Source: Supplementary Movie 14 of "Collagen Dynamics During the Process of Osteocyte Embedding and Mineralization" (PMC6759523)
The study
The authors culture primary calvarial (skull bone) cells from 7 to 8 day old transgenic mice in osteogenic medium, in which they form bone nodules, and film them for up to two weeks to see how collagen is assembled and how osteocytes come to lie within it.

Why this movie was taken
It follows one cell among its neighbours in a culture from GFP-collagen/Dmp1-Cre/tdTomato mice. Green is GFP-tagged type I collagen. Red is tdTomato, switched on by Dmp1-Cre in preosteocytes and osteocytes, and also in some late osteoblasts. The white arrowhead marks the followed cell; L1 and L2 label two presumptive lacunae (holes in the collagen network). Single merged panel, widefield fluorescence, 20x objective, one image every 30 min. The printed clock gives days of culture, from 6.3 d to 11.3 d. No scale bar is visible in the first or last frame.

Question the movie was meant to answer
How does the marked red cell behave over time, in position and shape, relative to the surrounding collagen and the two labelled sites?

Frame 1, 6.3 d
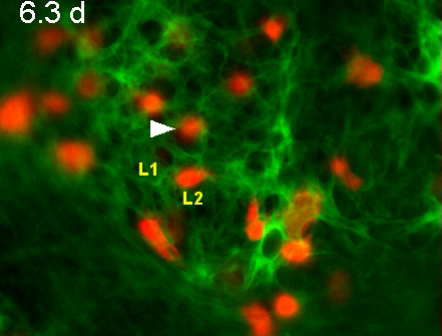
This culture is building bone matrix while some of its osteoblasts turn into osteocytes. Osteoblasts secrete type I procollagen, which is processed outside the cell and assembles into fibrils. In bone, some of these cells slow their secretion, extend dendrites and become enclosed in lacunae as the matrix mineralizes. Whether a cell is passively buried or moves into a space already shaped in the collagen is unsettled, and following one cell past two presumptive lacunae tests this.

At 6.3 d the GFP-collagen already forms a branching mesh, densest in cords and around cell-sized gaps, so assembly is well under way but uneven. Dmp1-Cre has been active in many scattered cells, whose tdTomato marks commitment toward the osteocyte fate but does not prove embedding. The marked cell is compact, without clear dendrites, and lies within the mesh close to both sites. L1 is a small gap with only faint tdTomato, perhaps from a cell out of focus, whereas a bright cell with a short tapered extension seems to occupy L2. Elsewhere, a thick collagen rim encircles a gap without tdTomato; it could be empty or hold an unlabelled cell. One large cell carries both signals, probably a late osteoblast still making collagen, though widefield overlap could mimic this.

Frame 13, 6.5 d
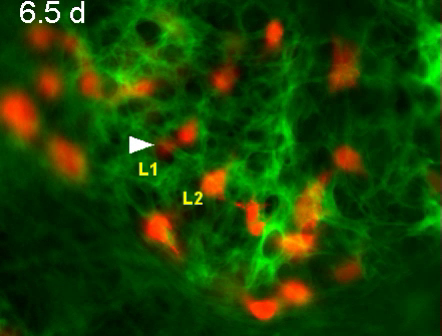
The marked cell begins to move toward L1, a gap that was already in the collagen before it arrived. For most of the interval it keeps its place and only tightens slightly; then, right at the end and within about an hour, dim tdTomato spreads from beside its bright body into L1. This is probably an actin-driven protrusion reaching deeper into the mesh, with the body still behind, although a second, out-of-focus cell could look similar.

L1's earlier faint tdTomato had faded by about 6.4 d, leaving a dark hole, so its first occupant probably left or moved out of focus. The cell at L2 has also pulled away from its site, so its earlier position there was not permanent embedding. A neighbour beside the thick collagen rim puts out fine processes while its body stays put.

The main collagen cords and many gaps persist while the cells shift and change shape, which suggests that commitment marked by Dmp1-Cre does not immobilize them.

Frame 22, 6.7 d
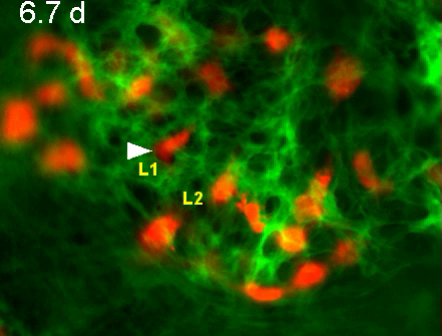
The marked cell is now hauling its body into L1 behind the protrusion it sent ahead. Within the first hour or two the bright body lengthens and joins the dim tdTomato in the gap, then its broad end shifts toward L1 and stays there, leaving a tapered tail pointing back to where it started. This continuity favours one cell over a second, out-of-focus one. The sequence of protrusion, body and trailing tail fits mesenchymal-type migration, probably driven by adhesion to collagen and actomyosin contraction. Entry is still incomplete, and part of the cell in L1 remains dim, perhaps deeper than the focal plane.

The mesh around L1 changes little, so the cell seems to fit itself to an existing space; local collagen cleavage cannot be excluded. The former L2 cell shifts farther from its site, while the cell on the other side of L2 withdraws its long process. The neighbour beside the collagen rim keeps its branched processes, and two cells at the nodule edge move inward, so motility is widespread.

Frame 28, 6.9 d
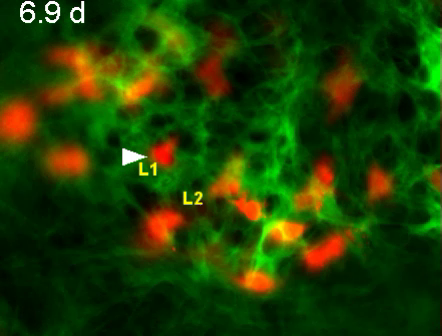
The marked cell completes its move into L1 by releasing its rear. For most of the interval it stays stretched between L1 and its starting point while the brightest tdTomato shifts from the tail side to the L1 end, as cell content moves forward or rises into focus. Then, within about the last half hour, the tail shortens abruptly to a stub, leaving a compact body in the gap. A slow forward shift followed by a sudden recoil fits actomyosin tension building until the rear adhesions let go, though neither is labelled here. The surrounding mesh keeps its general layout, so occupancy has changed more than the collagen has.

A cell at the nodule edge uses a similar sequence: its body moves up toward a fine, branched front anchored near collagen strands. The dim neighbouring patch was therefore probably its leading process, not a second cell. Beside L2, a flanking cell pushes a blunt lobe toward the site, but does not fill it.

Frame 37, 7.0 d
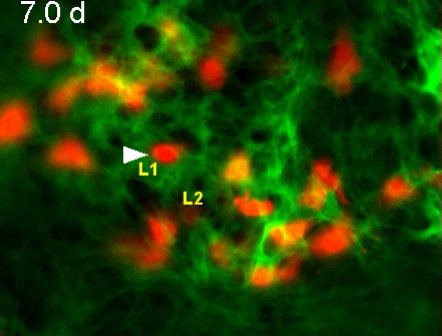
The marked cell has settled in L1 and stopped travelling. It draws in the last of its tail early in the interval, becomes a smooth oval and holds position for several hours; only near the end does a short, dim extension appear on the side away from the arrowhead. The cell probably relaxed after its rear detached and is starting to probe again. Nothing yet shows whether it will stay, since the lacuna has no new collagen rim.

Its neighbours remain active. At the nodule edge, the migrating cell advances toward its branched front and shortens into a broad body. A faint trail behind it loses continuity, leaving dim tdTomato beside the lower edge cell, either a process of that cell or another cell coming into focus. The flanking cell below L2 withdraws its lobe and spreads tdTomato the opposite way, although two overlapping cells could be separating. Across L2, the GFP- and tdTomato-positive cell rounds up farther away. The main collagen cords persist throughout.

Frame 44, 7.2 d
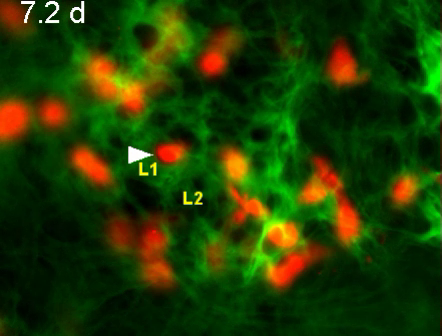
The marked cell stays in L1 but does not become still. Its body lengthens briefly away from the arrowhead, shortens, then broadens and shifts slightly the same way, with a dim lobe leading. It is probably testing the far wall of the lacuna with short protrusions that do not yet pull it out. The collagen around it shows no clear new rim, so occupancy is still not embedding.

A second gap is now partly occupied. A neighbour straddles the thick rim, and the lobe on its inner side swells until it overlaps about the upper half of the rimmed gap, with the collagen wall still visible across the cell. The cell may be squeezing through or lying over or under the strands; widefield cannot tell. The branched neighbour on the other side of the rim stays put and keeps its processes.

At the nodule edge, the large cell stretches along the outer collagen until it nearly touches the upper cell, then narrows into a spindle. A dim patch separates from its rear and ends up against the lower edge cell; it could be a shed tail or an overlapping cell. That lower cell's round body gives way to a bright elongated one where the dim tdTomato was, favouring one cell shifting its contents.

Below L2, tdTomato resolves into separate bodies, supporting overlapping cells; L2 stays unfilled.

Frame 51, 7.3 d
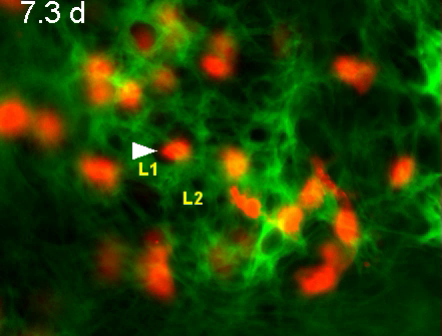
The marked cell is creeping across L1 rather than settling at its centre. Its body stays compact but shifts slightly farther from its starting side, leaving a narrow dark gap behind. It is probably moving along the lacuna's collagen wall, although the step is small and no new collagen closes around it.

The lower edge of the nodule shows the larger movement. Over the first two hours or so tdTomato links the lower edge cell, along the outer collagen, to the base of the spindle-shaped cell; the bright body then shifts that way, a tapered rear retracts, and a process curves up the outer strands. This looks like a protrude-then-pull step guided by aligned collagen, but the dim patch that lay beside this cell may be a second, overlapping cell that supplies part of the apparent process. The spindle cell's body rounds as its upper process thins.

The neighbour straddling the thick rim withdraws its lobe and slides along its cord toward the upper cell, leaving the rimmed gap open again. Its entry was therefore partial and brief, and the rim keeps its form without it. Near the top of the field, another dark gap gains dim tdTomato, from either a cell entering or one rising into focus.

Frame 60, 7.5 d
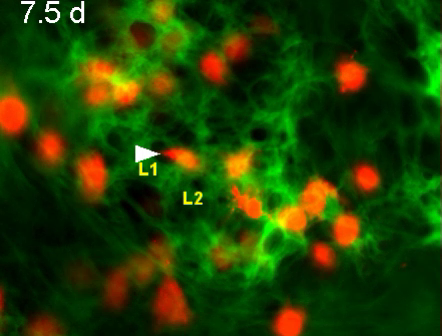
The marked cell is starting to leave L1, so its stay there was temporary. Early on it elongates away from its starting side; its broad body then gradually moves out over the far wall and slightly toward L2, leaving a narrow tail in the gap. It is probably polarizing for another protrude-then-pull step. GFP-collagen overlaps its front, suggesting that it is sliding above or below strands. The mesh keeps its general layout, but L1 itself has opened out: its dark area is about one and a half times what it was just before the cell entered. The cell has probably pushed strands aside or cleared some, though network tension could also widen the gap.

At the nodule edge, the lower tdTomato separates into two bodies early on. The smaller rounds up near the spindle cell; the larger travels out of the nodule, trailing a tail it later retracts. Overlapping cells are the likely source. Division is unlikely, because a companion movie of this study describes such tdTomato cells as post-mitotic. The spindle cell loses its processes and rounds, while the upper cell broadens around a collagen patch. Another cell moves steadily inward, so traffic runs both ways. Beside L2, the branched cell extends fine processes without moving its body.

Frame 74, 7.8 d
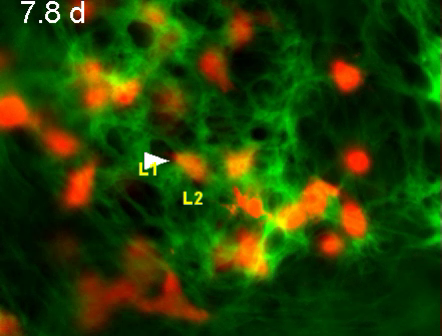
The marked cell has almost vacated L1 and its front now reaches the edge of L2. It stretches toward L2 early, then its body creeps forward while a thin, dim tail lingers in L1, shortening to a remnant by the end. This is slower than its entry, with no clear sudden recoil, so its rear adhesions probably release gradually. The body's stronger overlap with GFP-collagen suggests it is squeezing among, or passing over or under, strands. L2 is the small dark gap that the first L2 cell left behind; it is narrower than the marked cell and still almost free of tdTomato. L1 stays open and wide.

A cell below the nodule, probably the one that recently left, comes back: it extends a long process inward, draws up to the collagen edge within a few hours, then spreads more slowly alongside the thick rim. Leaving the nodule is therefore apparently reversible. The rimmed gap itself stays unfilled. The upper gap that had gained dim tdTomato darkens again, so that occupant was transient or has moved out of focus. Beside L2, the branched cell again extends fine processes while its body stays put.

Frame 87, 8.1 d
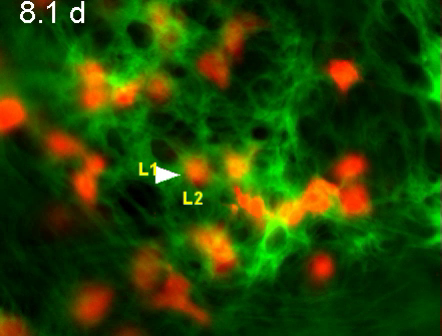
The marked cell finishes leaving L1 and pushes its front into L2. Early on its last tail leaves L1, and the side facing L2 fills the small dark gap there with tdTomato, which then stays. The body behind still overlaps GFP-collagen and becomes rounder by the end. The clear tdTomato within the gap, beside a body veiled by collagen, suggests that part of the cell sits in the hole while the rest lies above or below strands. L2 is narrower than the cell, so entry is only partial.

L1 persists as a collagen-lined gap with only a trace of tdTomato. Its dark area is now roughly double that at 6.3 d, and it holds this size once empty, while the neighbouring gap where the cell began changes far less. Most of the widening coincided with the cell's stay and departure, so the cell probably remodelled L1, by pushing or by cleaving collagen, rather than only borrowing it.

Below L2, the cell mass beside the thick rim peels away within about three hours and gathers into a broad body. The rim it exposes stays intact. The mass still carries GFP as it moves, hinting at intracellular procollagen, though overlying matrix could contribute.

At the nodule edge, the upper cell reaches the collagen-bound chain, stretches outward, then shortens as its lower neighbour moves up beside it. Another edge cell drifts outward. The chain itself barely moves, so adhesion along that dense cord may be restraining these cells.

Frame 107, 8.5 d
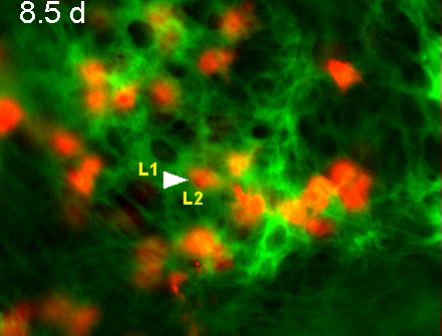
The marked cell brings its body over L2 and stays there. Within the first two hours or so its rounded body flattens; it then stretches obliquely, with a dim part trailing back toward L1, and advances by somewhat less than half its own length. It ends as a short oval that covers the small L2 gap and extends past it, much where the first L2 cell lay at 6.3 d. It is probably drawing its rear forward and taking up the site, while the narrow gap or surrounding collagen limits how far it fits. L1 stays open, wide and collagen-lined.

The most abrupt change is below the nodule. A spread cell with a long tapered process keeps its form for most of the interval, then within about two hours is replaced by small bright tdTomato fragments. This suggests death and fragmentation, perhaps apoptosis, although a detaching cell could also leave such remnants.

The edge cell that had drifted outward returns and docks beneath the collagen-bound chain, so that exit too was reversible. The two cells at the chain's outer end close into a tight cluster. Beside L2, dim tdTomato appears in previously dark gaps, from cells entering or from deeper cells shifting toward focus.

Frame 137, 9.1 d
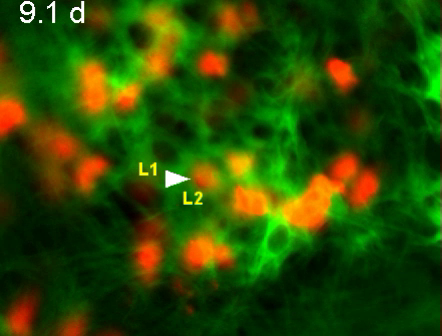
The marked cell has stopped advancing and is rounding up over L2. Over the first half of the interval its oblique oval shortens into a compact round body, which then keeps its place with no visible new process. The rounding begins while the mesh is still sharp, so it is a real change of shape. Its tdTomato dips later, when the whole mesh softens in two steps near 8.9 and 9.0 d, and then partly recovers, so focus explains that dip better than sinking. This could be early confinement, but no distinct collagen rim encloses it yet.

Below L2, the broad cell rounds, moves sideways until it touches the neighbouring pair near 8.9 d, then withdraws within a few hours to a small companion. The contact is thus brief. A dim cell slides along the collagen to end against the pair, whose tdTomato concentrates into one bright body. The nearby fragments scatter and fade, favouring death over a shed tail.

The edge cell docked beneath the chain merges into its outline, while the outer cluster loosens into two distinct bodies. The thick rim persists.

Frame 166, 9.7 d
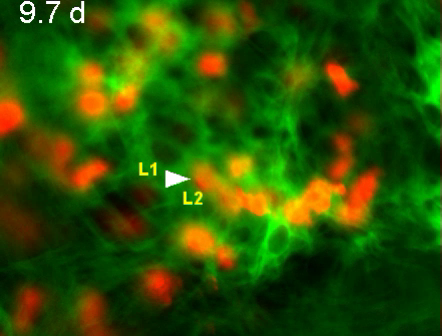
The marked cell stays rounded over L2 for most of the interval. Then, within roughly the last two to three hours, it becomes continuous with a dimmer band reaching the neighbouring pair. Either it has sent out a protrusion or the nearer neighbour has stretched back to meet it; widefield overlap cannot tell these apart. If the extension is its own, the cell was resting rather than being confined, which weakens an early-embedding reading. Its body has hardly moved.

Below L1, the lower cell proves to be two. By about 9.4 d the bright one has moved outward behind a small lobe, then it slows and rounds. The dim one shifts the other way into an existing dark gap and spreads along it, where curved collagen strands now show beneath it, perhaps newly exposed rather than new.

At the chain's outer end, a cell pushes out late and joins the base of the outermost cell, probably the docked cell leaving again. The thick rim is unchanged.

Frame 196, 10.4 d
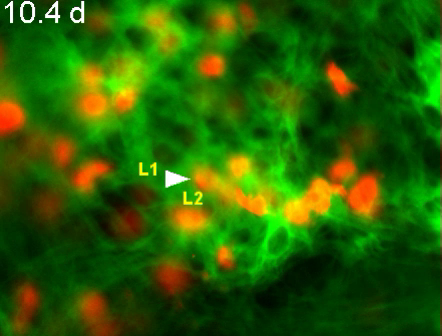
The marked cell is now parked over L2. Its body barely moves, and the tdTomato band to the neighbouring pair persists for more than half a day, so this is a lasting extension or overlap rather than a brief probe. It could be an early dendrite-like connection, but no fine process resolves. The body's own tdTomato holds roughly steady while GFP-collagen over it rises in step with the nodule as a whole, so its outline blends into its surroundings without evidence that this cell is being covered faster than others. No clear collagen rim encloses it.

The broad cell below L2 makes the main advance: it leaves its small companion, creeps toward L2, and flattens after about 10.0 d as progress slows, perhaps against denser collagen. The dim cell below L1 rounds up within its gap while the same strands cross it, suggesting that it lies over or beneath them.

At the outer end, a body pushes away near 9.9 d, then rejoins within hours. The thick rim persists. GFP-collagen brightens across the nodule but not in the culture outside it, which favours continued assembly over a change in exposure, though focus may contribute.

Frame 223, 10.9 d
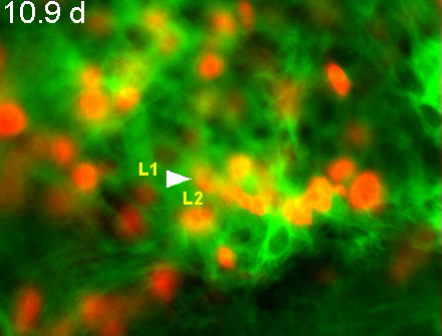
The marked cell stays parked over L2 while its outline blends into the matrix and the neighbouring cells. Its body scarcely moves, its tdTomato holds nearly steady, and the band to the pair stays continuous. GFP-collagen over the cell rises no more than in the rest of the nodule, so the loss of contrast does not show that this cell has sunk or been buried. Lasting immobility is consistent with confinement, but no rim resolves around it.

L1 is no longer dark. From about 10.5 d a dim, round tdTomato body appears within it and slowly brightens without moving. It could be a cell inside the gap switching on the reporter, or a deeper cell rising into focus; the marked cell is not its source. Another small body appears in the gap where the marked cell began.

Several neighbours become compact. The cell on the far side of L1 keeps a lobe pointing toward that site until about 10.7 d, then withdraws it within a few hours and rounds up. The cell below the nodule condenses earlier, and an isolated cell above the chain loses its small projections. These cells have probably reduced their protrusive activity, which is not in itself proof of embedding.

Motility persists outside: a dim cell appears near 10.5 d, then travels along the outer nodule, elongating as it nears the collagen edge. The thick rim persists.

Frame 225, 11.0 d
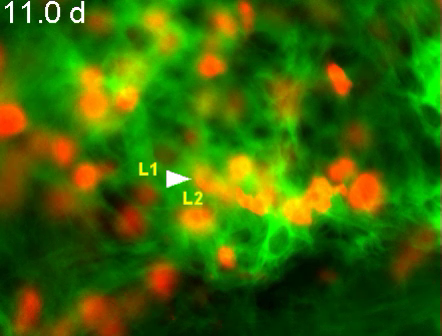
The marked cell stays parked over L2, with no visible travel or new process over about an hour, and the dim tdTomato body in L1 also keeps its place. This is too short to tell confinement from a pause. Partway through, the cell's outline and the collagen strands sharpen and brighten together, then soften again. Matrix cannot be laid down and removed that fast, so focus or exposure affects how buried this cell looks; its lasting immobility is the better evidence. The tdTomato band to the pair persists through the change, but still resolves no fine dendrite.

Two isolated cells away from the marked one look slightly less smooth: one near the top of the field shows small corners, and the elongated one above the chain gains a blunt lobe at one end. They may be probing locally without moving their bodies, though the same change in sharpness could bring such corners out. The thick rim and its open gap remain unchanged.

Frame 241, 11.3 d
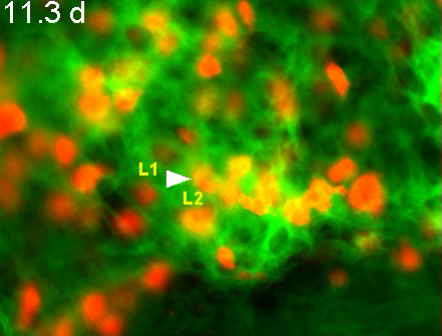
The marked cell ends the film where it has stayed since about 8.5 d, rounded over L2 and still joined by tdTomato to the neighbouring pair. Its outline becomes clearer as many other cells and strands sharpen too, so focus explains this better than movement. No closed collagen rim or resolved dendrite surrounds it, so it may be confined, but embedding is not shown. Across the film, it entered L1, left it, moved into L2 and then stalled, so occupying a lacuna was reversible at the first site and lasting, so far, at the second.

In L1 the dim tdTomato body goes on brightening in place, and the one in the gap where the marked cell began becomes distinct and elongated. Gaps once left open may therefore be refilled, or may have held unlabelled or deeper cells.

The cell on the far side of L1 swells toward its short process and becomes angular, so its earlier rounding was a pause. Below it, a strand now crosses the sharpened body of the dim cell, which fits fibrils lying over it, although widefield cannot prove depth.

At the outer nodule, an elongated cell shortens gradually and rounds up late, as a smaller body carrying both GFP and tdTomato appears along the collagen edge, perhaps a matrix-producing cell or a fragment. The thick rim persists.

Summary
Osteoblasts secrete type I procollagen that assembles into fibrils outside the cell; those becoming osteocytes switch on Dmp1 and can end up enclosed in lacunae. At 6.3 d the GFP-collagen already forms a branching mesh with cell-sized gaps, among motile tdTomato cells. The marked cell sends a protrusion into L1 at about 6.5 d, hauls its body in and detaches its rear by 6.9 d, probably by actomyosin-driven migration. It shifts within L1, then leaves between 7.5 and 8.1 d. Its front enters the small L2 gap at about 7.9 d and its body covers that site by 8.5 d. It rounds up by 9.1 d and stays there until 11.3 d, joined by tdTomato to neighbours from about 9.7 d.

L1 roughly doubles in area around the time it is occupied and left, then holds that size. Many cords and gaps outlast their occupants, while GFP-collagen rises across the nodule but not outside it, suggesting continued assembly, though focus varies.

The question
The movie answers this clearly for position, only partly for shape and embedding. The marked cell starts outside both sites (6.3 d), occupies L1 as a smooth oval (7.0 d), lies elongated between L1 and L2 (7.8 d), and then moves into L2 and stays (8.5 to 11.3 d). It lengthens and grows a tail when moving, and becomes compact when it stops. Both gaps existed before it arrived, but L1 was wider when it left, so it used an existing space and probably reshaped it; occupancy of L1 was reversible. From about 10.5 d L1 again contains a dim tdTomato body. L2 is narrower than the cell, and widefield images cannot show whether the rest lies over or under collagen. No closed rim or dendrite resolves, so final embedding is unproven.

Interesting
1. L1 widens mainly while the marked cell is in it or leaving, whereas the thick-rimmed gap, entered only in part by another tagged cell at about 6.8–7.3 d, does not widen. The widening is measured; the cause is a guess between pushing, collagen cleavage and network tension. MMP13 is known to be needed for remodelling around mature osteocytes (PMC9718876), so a metalloproteinase inhibitor, compared with blocking myosin, would separate these. Confocal imaging would exclude a change in depth.

2. Tagged cells apparently leave the nodule and return (about 7.5–8.5 d), so exit may be reversible after Dmp1-Cre activation. I am moderately sure, because overlapping cells can swap identities. In bone-chip cultures, Dmp1-Cre-labelled cells migrate out of bone and stop expressing a live Dmp1 reporter (PMC3765403). Sparse multicolour labelling plus such a reporter would settle both points here, since tdTomato stays on after recombination.

3. A chain of cells overlapping dense GFP-collagen hardly moves from 7.8 to 11.3 d while others roam. Adhesion, matrix confinement or cell–cell contacts could hold it. The immobility is clear; the mechanism is a guess. Integrin blockade, local collagenase and connexin 43 or cadherin inhibition would separate these.

